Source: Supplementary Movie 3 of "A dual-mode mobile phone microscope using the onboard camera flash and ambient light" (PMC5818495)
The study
The authors built a 3D printed clip that holds a second phone camera lens in front of an iPhone 6s camera. With the phone flash on it gives brightfield images; with the flash off, ambient light gives darkfield images. They test it on several kinds of sample.

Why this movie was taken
It tests the darkfield mode on a moving sample. Frozen and thawed cattle semen is mounted between a microscope slide and coverslip and lit by sunlight, with the flash off. There is no stain or fluorescent marker: light trapped in the glass reaches the camera only if something in the sample scatters it, so any scattering material, sperm or not, looks bright on a dark background. Single panel, recorded in the phone's Video mode at 3x digital zoom (0.73 µm per original camera pixel; the scale of this file may differ). The paper calls it an 11-second movie. No clock or scale bar is visible in the first and last frames.

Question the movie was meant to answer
What can be seen of the sperm and their movement in darkfield, and what else appears in the field?

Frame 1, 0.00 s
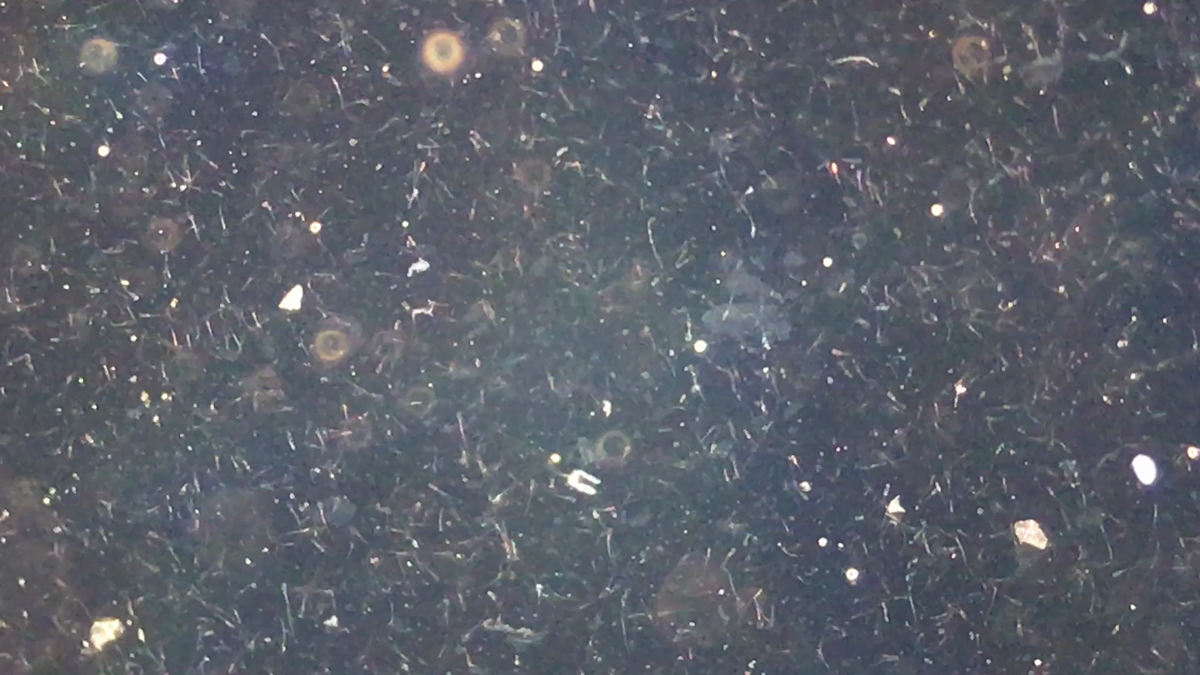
Bull sperm are self-propelled cells. A flattened head carries the condensed paternal genome, the midpiece holds a sheath of mitochondria, and a long flagellum drives the cell. In the flagellum, dynein motors burn ATP to slide microtubule doublets of the 9+2 axoneme, and regulated sliding becomes travelling bends that push the cell forward. Bull sperm from other work are roughly 60-70 µm long, mostly tail. Freezing and thawing damages membranes and mitochondria, so a thawed sample typically mixes swimmers with immotile and dead cells. The movie asks whether scattered light alone can reveal these cells and their beating.

The sample is crowded: hundreds of fine, straight or gently curved threads lie at many angles, with no common heading. They are most likely sperm, and a number of them taper from a broader or brighter end, plausibly the flattened head, to a thin tail; the midpiece cannot be told from the rest of the tail. A curved tail could be beating or set in a bend, so this frame cannot show which cells are alive. Among them sit compact, much brighter bodies, probably debris or freezing-medium particles such as lipid droplets, though nothing here identifies them. Hazy discs and rings are probably scatterers at other depths or on the glass.

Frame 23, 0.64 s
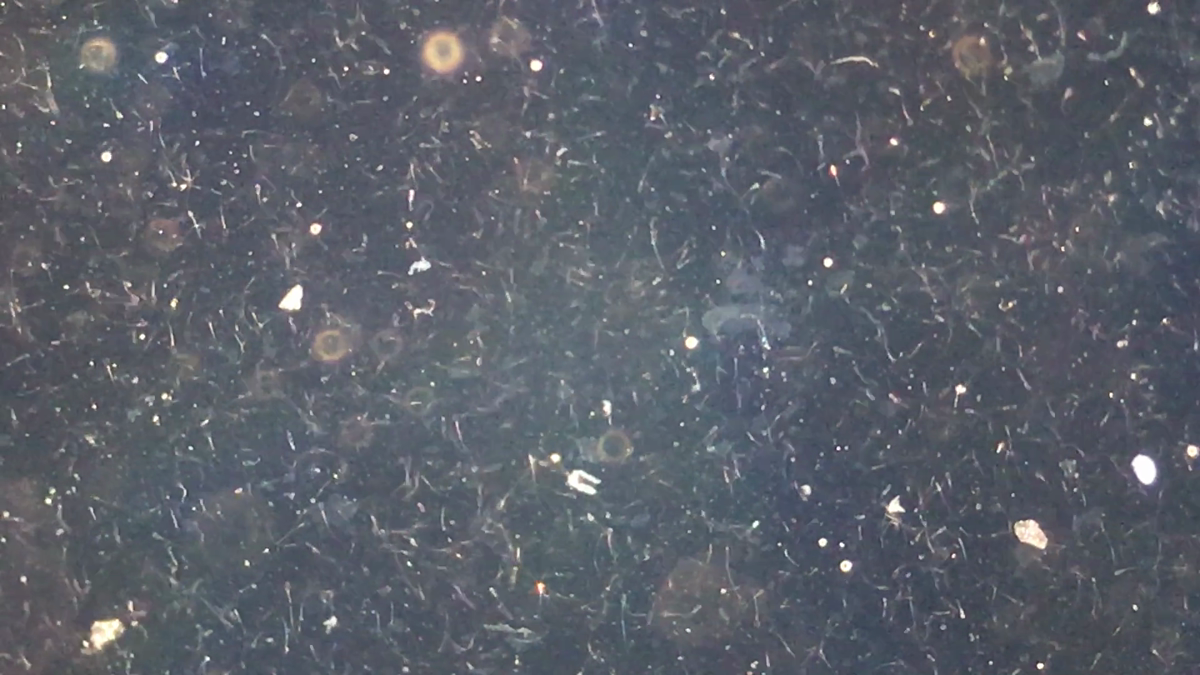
Many of the sperm are alive and swimming. From image to image a large set of fine threads advances along its own length on smooth paths, at about four widths of the larger round bodies per second, while neighbouring debris stays put; their headings spread evenly in all directions, so drift of the whole sample cannot explain it and each cell must be driven by its own dynein-powered flagellum. As they go the swimmers rock from side to side, the expected recoil of a beating tail, and a thread may also brighten or fade because its cell rolls or leaves focus.

Other threads keep their place and shape, including the bright arc near the top and a star-like cluster at upper left. If sperm, they are probably dead, immotile or stuck.

The compact bodies fall into two groups. Angular fragments and the large bright oval stay fixed, probably on the glass, while several small round bodies move in different directions; one near the centre goes left by most of its width and one at lower right goes up and left by about as much. Those are probably suspended and pushed by fluid stirred by nearby swimmers.

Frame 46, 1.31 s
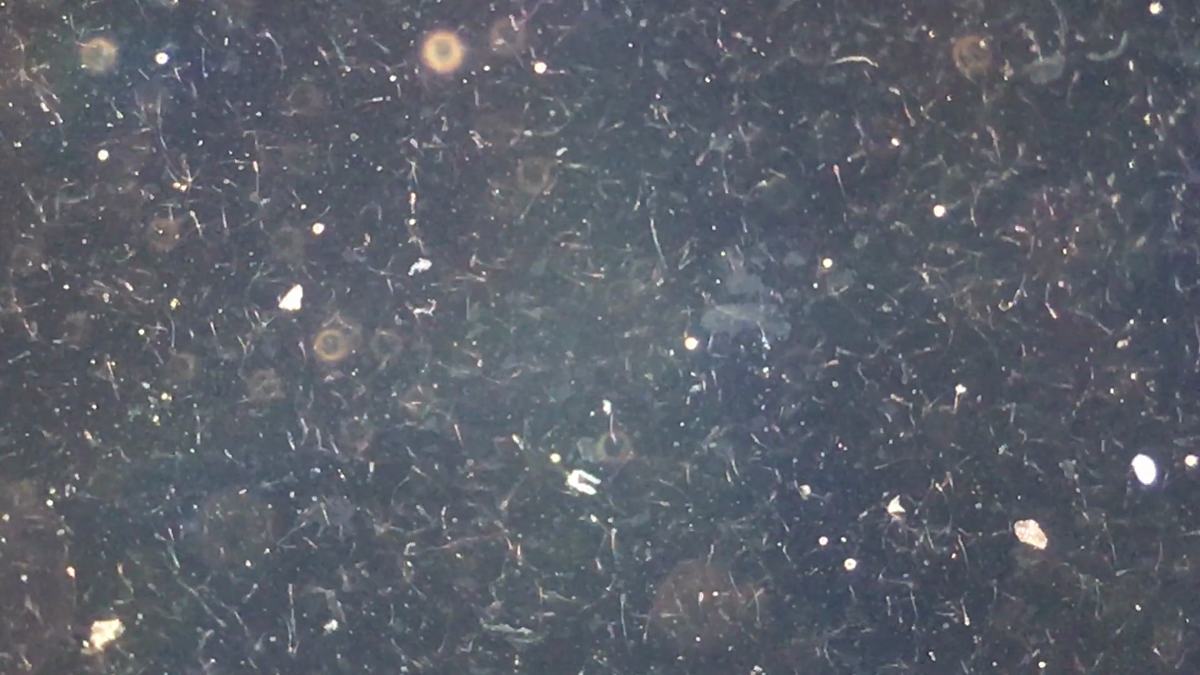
Motile sperm keep swimming without a shared heading. Between the fixed fragments their threads glide along separate paths, so a bent thread near the upper right and several near the middle left are lost from their places while others move in. The activity neither fades nor speeds up, which is consistent with a steady ATP supply to dynein in the living fraction.

The small round bodies give a record of force. One at upper left shifts left, its neighbour below shifts right, and one at the right edge drops by about its own width, while several others barely move. Thermal jostling is probably too weak to carry bodies this size so far in 0.7 s, so sperm bumping them or stirring the fluid remains the better explanation.

The bright arc still looks immotile. In the star-like cluster the core and its short arms keep their shape, so these are probably stuck, non-beating cells or debris. A bright-ended thread to the left of the core has been edging right and now nearly touches it.

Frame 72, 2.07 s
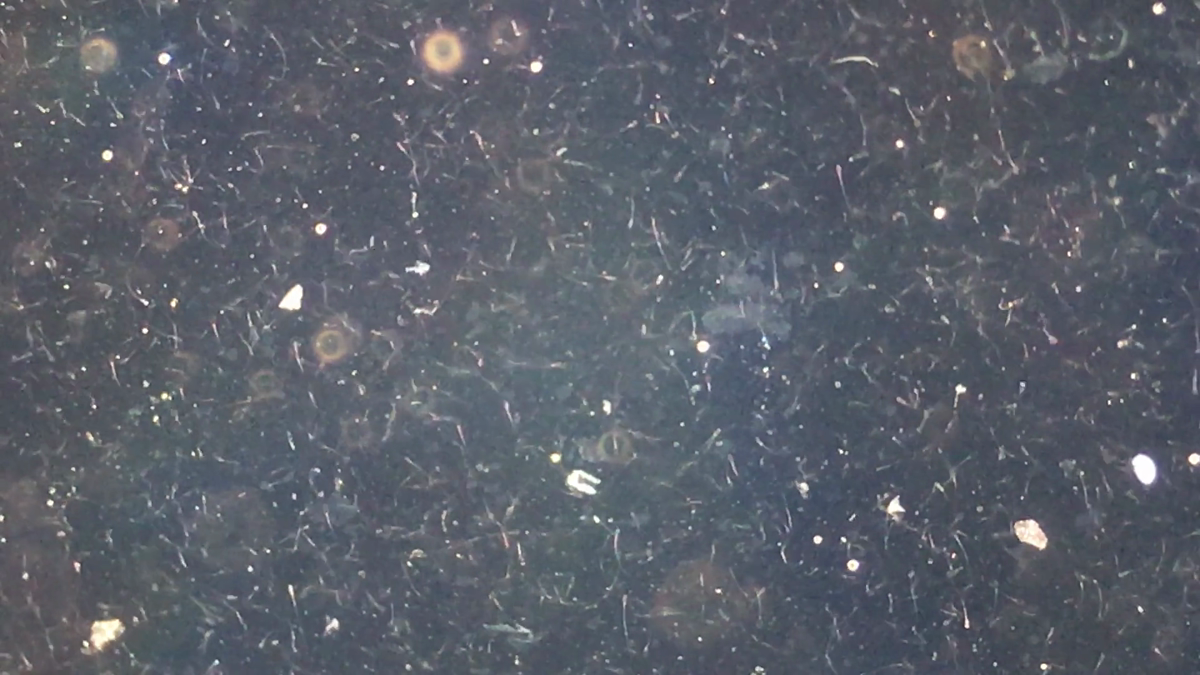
Motile sperm keep stirring the sample with no sign of tiring: they travel along separate paths at an unchanged speed, again without a shared heading, while the bright arc keeps its shape and is still probably a dead or immotile cell.

The star-like cluster looks more like a tangle of immotile cells around a granule. Its bright core stays put and its short arms hold their angles, at least one of them broader at its outer end, as an outward-pointing head would be. The bright-ended thread on its left lies against the core. Thin threads that come and go around the cluster are better explained by swimmers crossing it than by its own arms beating.

Two round bodies near the centre travel right by about their own width, gradually rather than in one kick, which suggests sustained flow or pushing. Most other round bodies also shift slightly right, but a few go left, including one of a close pair at lower right. A weak bulk flow may therefore add to the local stirring proposed earlier, so these bodies are not a pure readout of sperm force.

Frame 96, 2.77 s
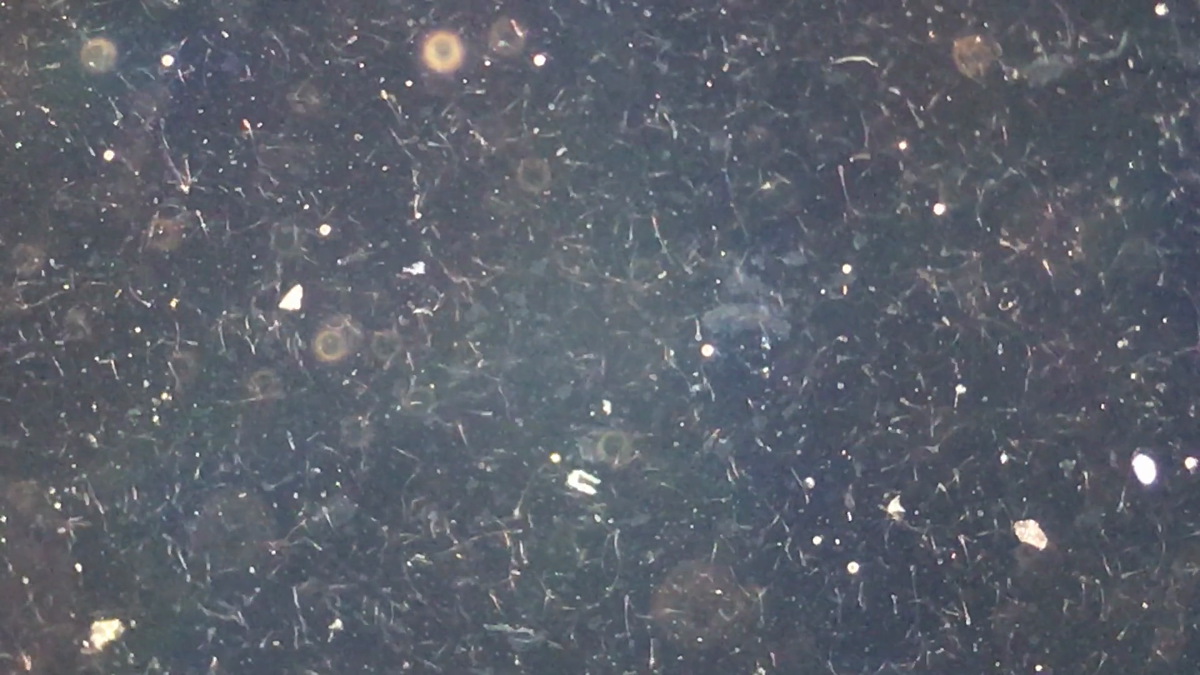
Motile sperm keep swimming with no shared heading or slowing. At the upper-left cluster, the bright-ended thread that had been drifting in from the left now merges with the core, at about 2.6 s, and its long, still tail becomes the cluster's longest arm. This is probably an immotile cell, or a granule with a cell attached, carried there by the slow rightward movement of unpowered material. Beside that arm a second thread flickers between broad and narrow from image to image, as a live cell rolling and beating would.

Some isolated threads also stay put. Right of centre, one club-shaped thread keeps its place and outline; it is probably an immotile or stuck sperm with its head at the thick end. Nearby, a small hooked thread keeps both place and curve while a swimmer that overlapped it moves off below. It may be a dead cell with its tail set in a bend.

The round bodies now favour local pushing over bulk flow alone. The two near the centre continue rightward, one fastest at the end, but a body to their upper right first sinks, then reverses and rises past its start, while the one at the right edge moves left and down. Uneven, reversing motion is expected if passing sperm bump or stir them; weak drift may still add to it.

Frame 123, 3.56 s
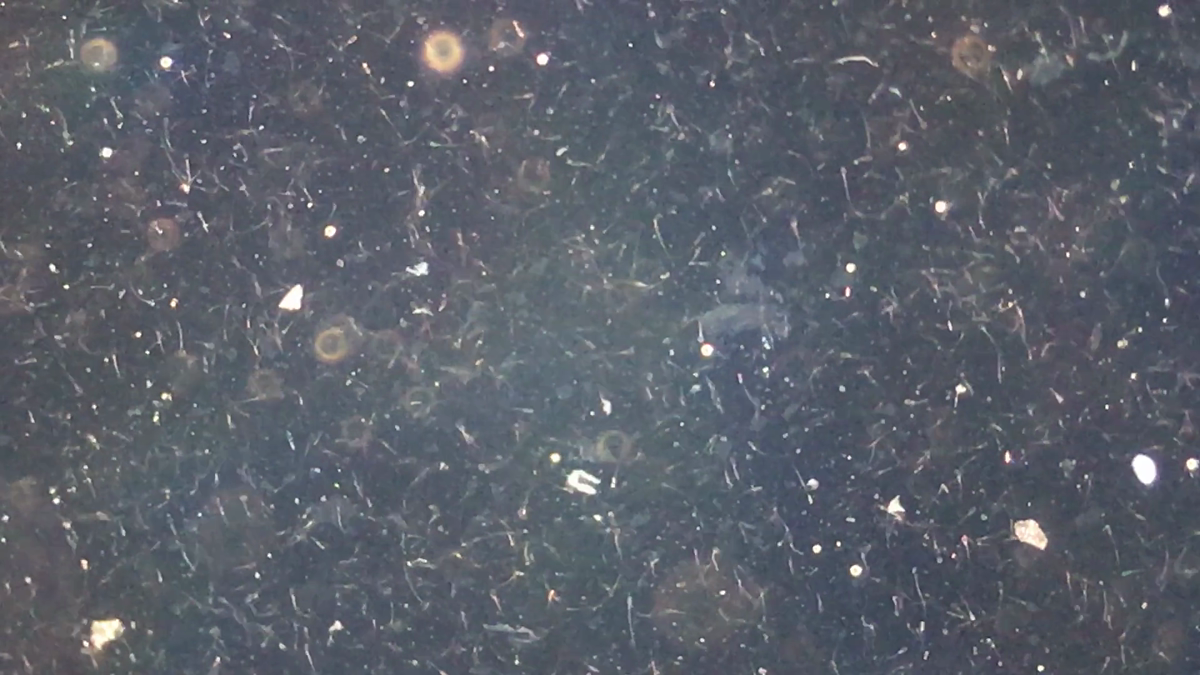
Motile sperm swim on beside cells that do not, and the left side of the sample now shows this contrast well. In its lower part, a conspicuous pair of adjoining threads is gone within about 0.3 s, and the threads around a group of fixed granules keep rearranging. Close by, a curved thread ending in a small spot and at least two short, straight threads hold position almost unchanged. They are probably dead, immotile or stuck sperm; freeze-thaw damage is a likely cause, though not one this movie can test. The club-shaped thread right of centre also stays still.

At the upper-left cluster the core, its short arms and the long arm all hold, while the flickering cell beside the long arm quietens or leaves. What remains looks immotile.

The round bodies still move unevenly: one of the lower-right pair sinks by nearly its own width while its partner moves less, a body near the centre barely shifts, and others go slightly right or left. Local pushing by sperm, over any weak drift, still explains this best.

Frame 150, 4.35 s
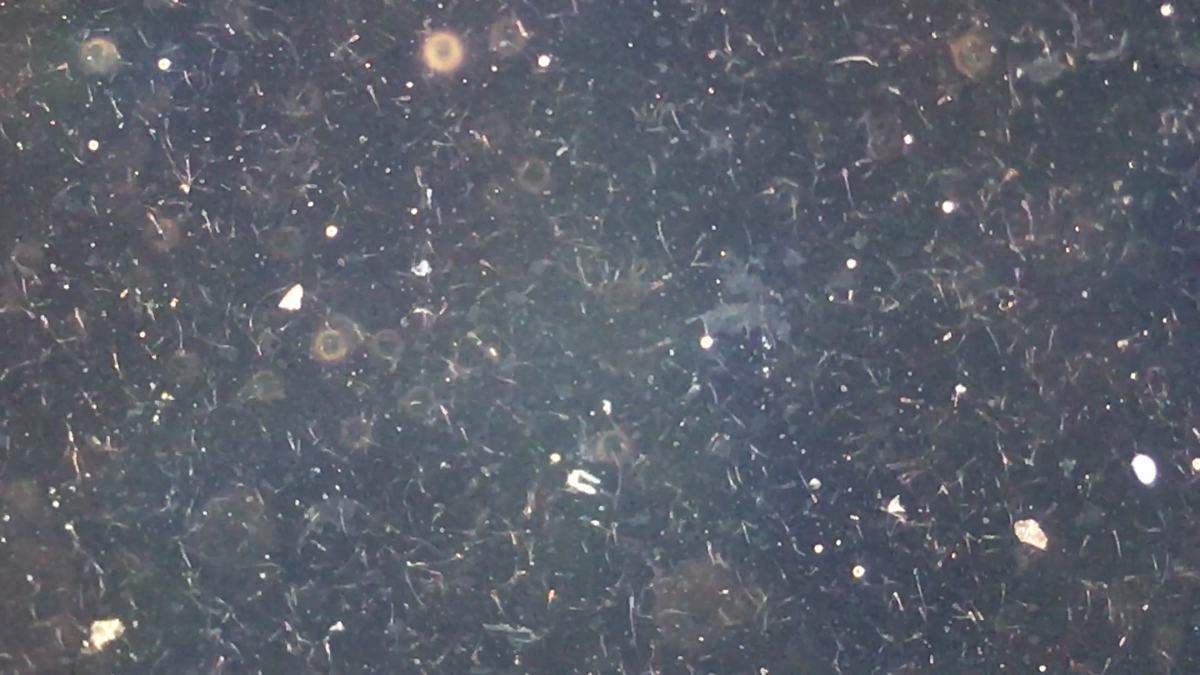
A swimming sperm can be seen pushing one of the round bodies at upper left. As the interval starts a thread lies against the body's lower-right side, its broad end pointing away and its tail end at the body, and it flicks between angles in successive images. The body barely moves until about 3.8 s, then shifts left by more than its own width and up by over half of it, mostly within about 0.2-0.3 s, while the sperm swims off the other way. At this scale viscosity erases inertia, so the body's motion tracks the force on it; a tail sweeping against it or driving fluid toward it would push it opposite to the cell's heading, though contact itself is not resolved.

The round body below it hardly moves, two near the right of centre shift right, one of them also upward, and one in the centre rises. Weak drift may add to this, but cannot explain the differences.

The star-like cluster keeps its core, short arms and long arm in place, fitting a tangle of immotile cells. The crossed threads just below it and the bright arc also stay still.

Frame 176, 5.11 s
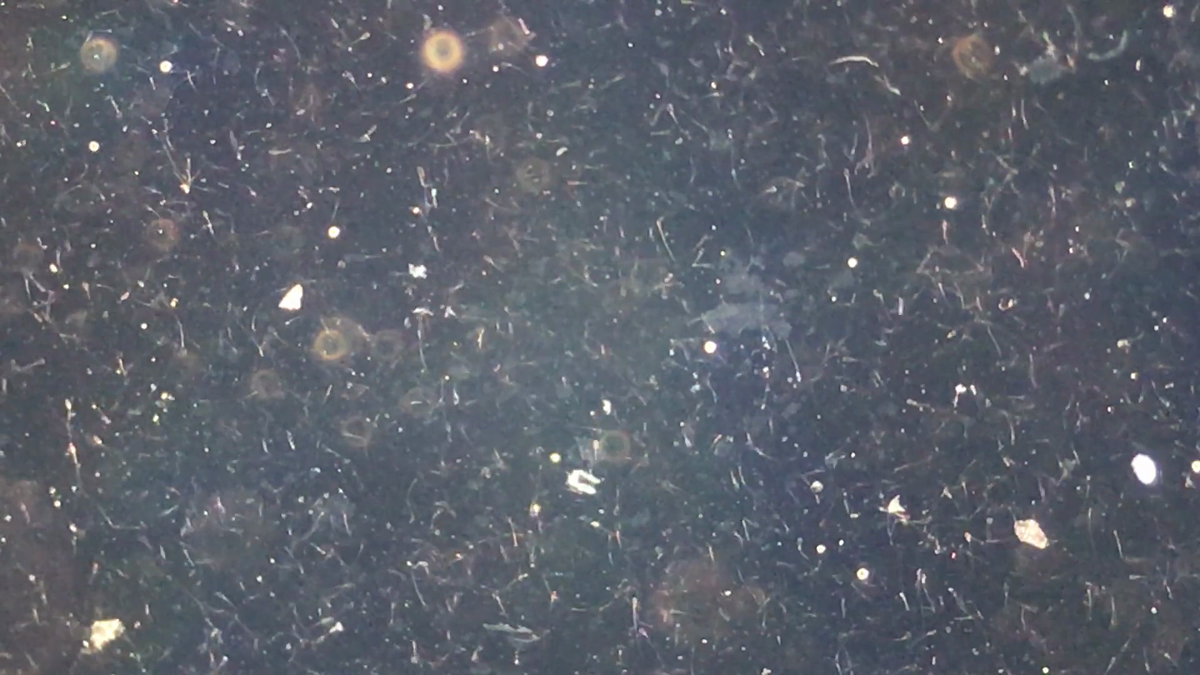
The push that moved the upper-left round body has ended: it now stays almost where it was left, shifting by only about a tenth of its width. This fits a brief force from a passing sperm better than steady flow, because in viscous fluid the body stops when the push stops.

Other bodies still feel uneven forces. One just right of centre edges right, then bends downward in the later part of the interval. The larger of the lower-right pair moves right and down, while one at upper right rises and another near it slips left. Most shifts have a small rightward component, so weak drift probably adds to the stirring by sperm.

Motile sperm remain active, with fine threads at lower left swimming out of their places within a few images. Among them, the curved thread below the triangular fragment and a short straight one nearer the centre hold position and shape throughout, so they are probably dead or stuck cells. The activity shows no visible decline.

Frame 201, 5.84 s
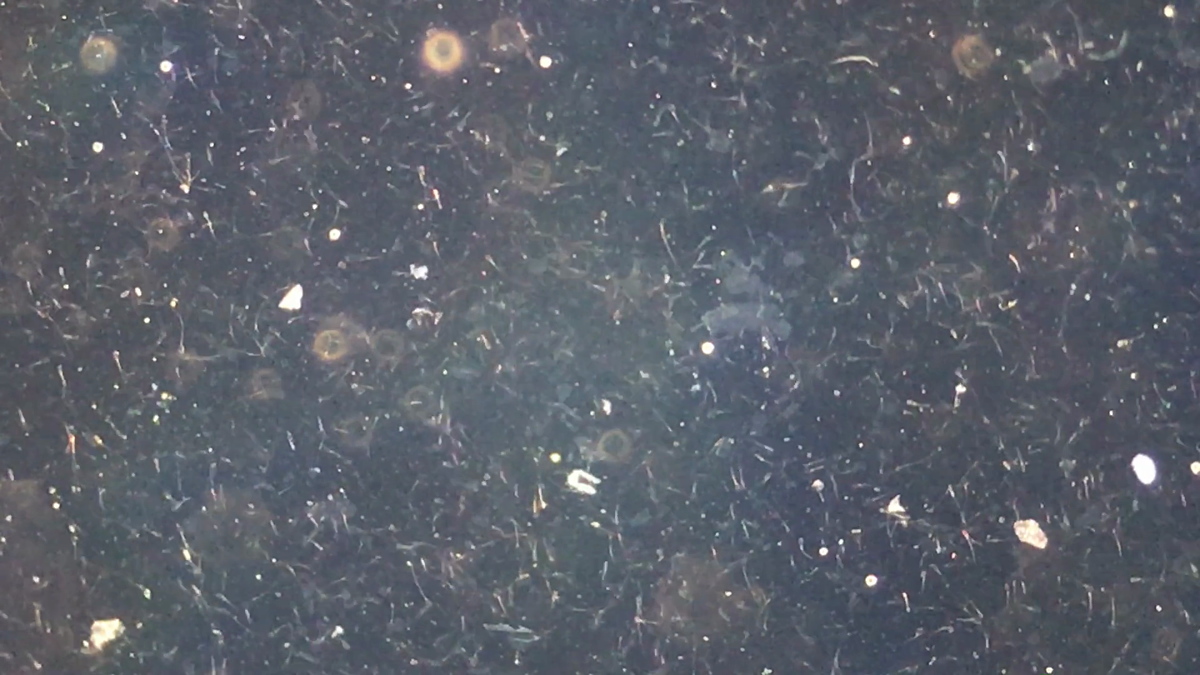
Sperm keep pushing the suspended bodies by different amounts, and the larger of the lower-right pair shows the most sustained case. It continues right and downward by about its own width, in small steps across the interval, adding to its earlier movement in the same direction. A single bump would end at once in viscous fluid, so this body probably feels repeated contacts or a persistent local current. Its smaller partner moves less, one body at upper right rises again, one near the centre slips left, and several others edge right, consistent with weak drift beneath uneven stirring.

At lower left, fine threads are still replaced from image to image, while the curved thread below the triangular fragment keeps its shape. Farther below, a bright spot holds its place but varies in brightness as the threads beside it change. It could be a stuck sperm whose flattened head flashes as it rolls, though a granule with swimmers passing would look similar. Motility shows no visible decline.

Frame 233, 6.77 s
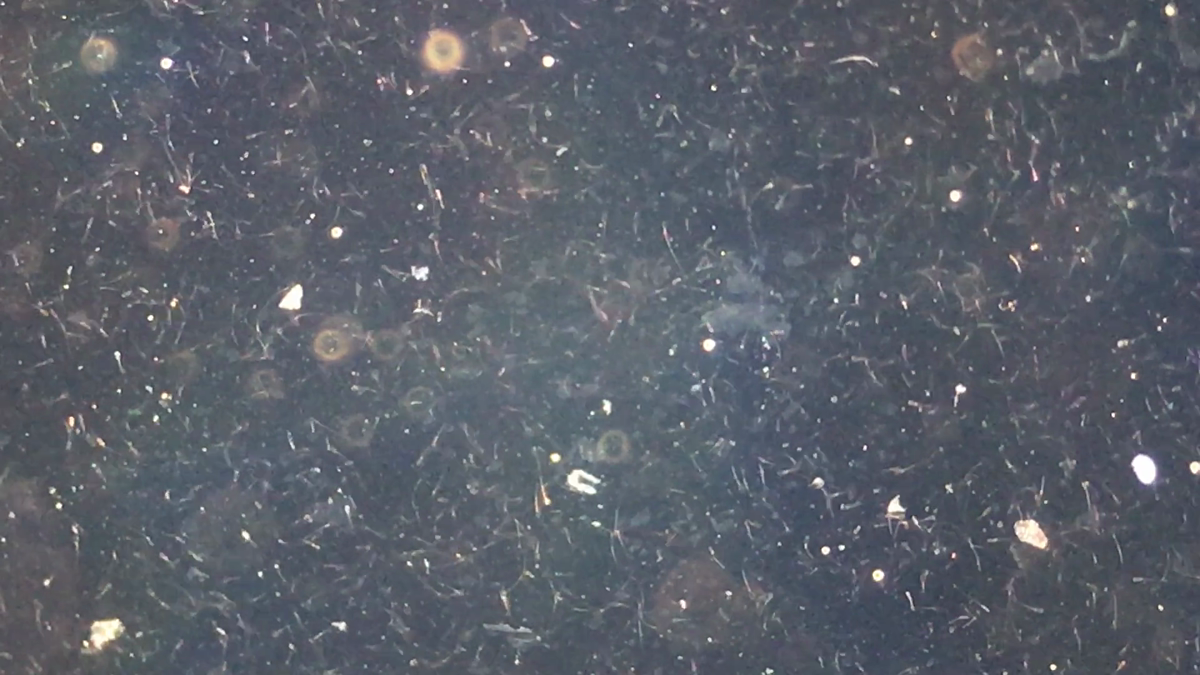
Sperm keep stirring the sample, but the force on the larger round body of the lower-right pair has changed direction. It still creeps right by about two-thirds of its width, in small steps, but now rises instead of sinking. No fixed local current would do this alone, so changing contacts or flows from passing swimmers probably contribute. Bodies at upper left and near the centre also rise, and several others shift slightly up or right, while one at far upper left stays put. Weak drift may therefore have turned upward beneath the uneven pushing.

On the right side, swimmers keep passing a short curved thread and the club-shaped one, both still probably immotile or stuck cells. Beside the curved thread, a faint body that was already there turns bright within a single image about halfway through, just as a swimmer's thread touches it, and then keeps its place. A stationary cell or particle tipped into a strongly scattering orientation is likelier than a new arrival, since flattened objects scatter very differently face-on and edge-on. Motility shows no visible decline.

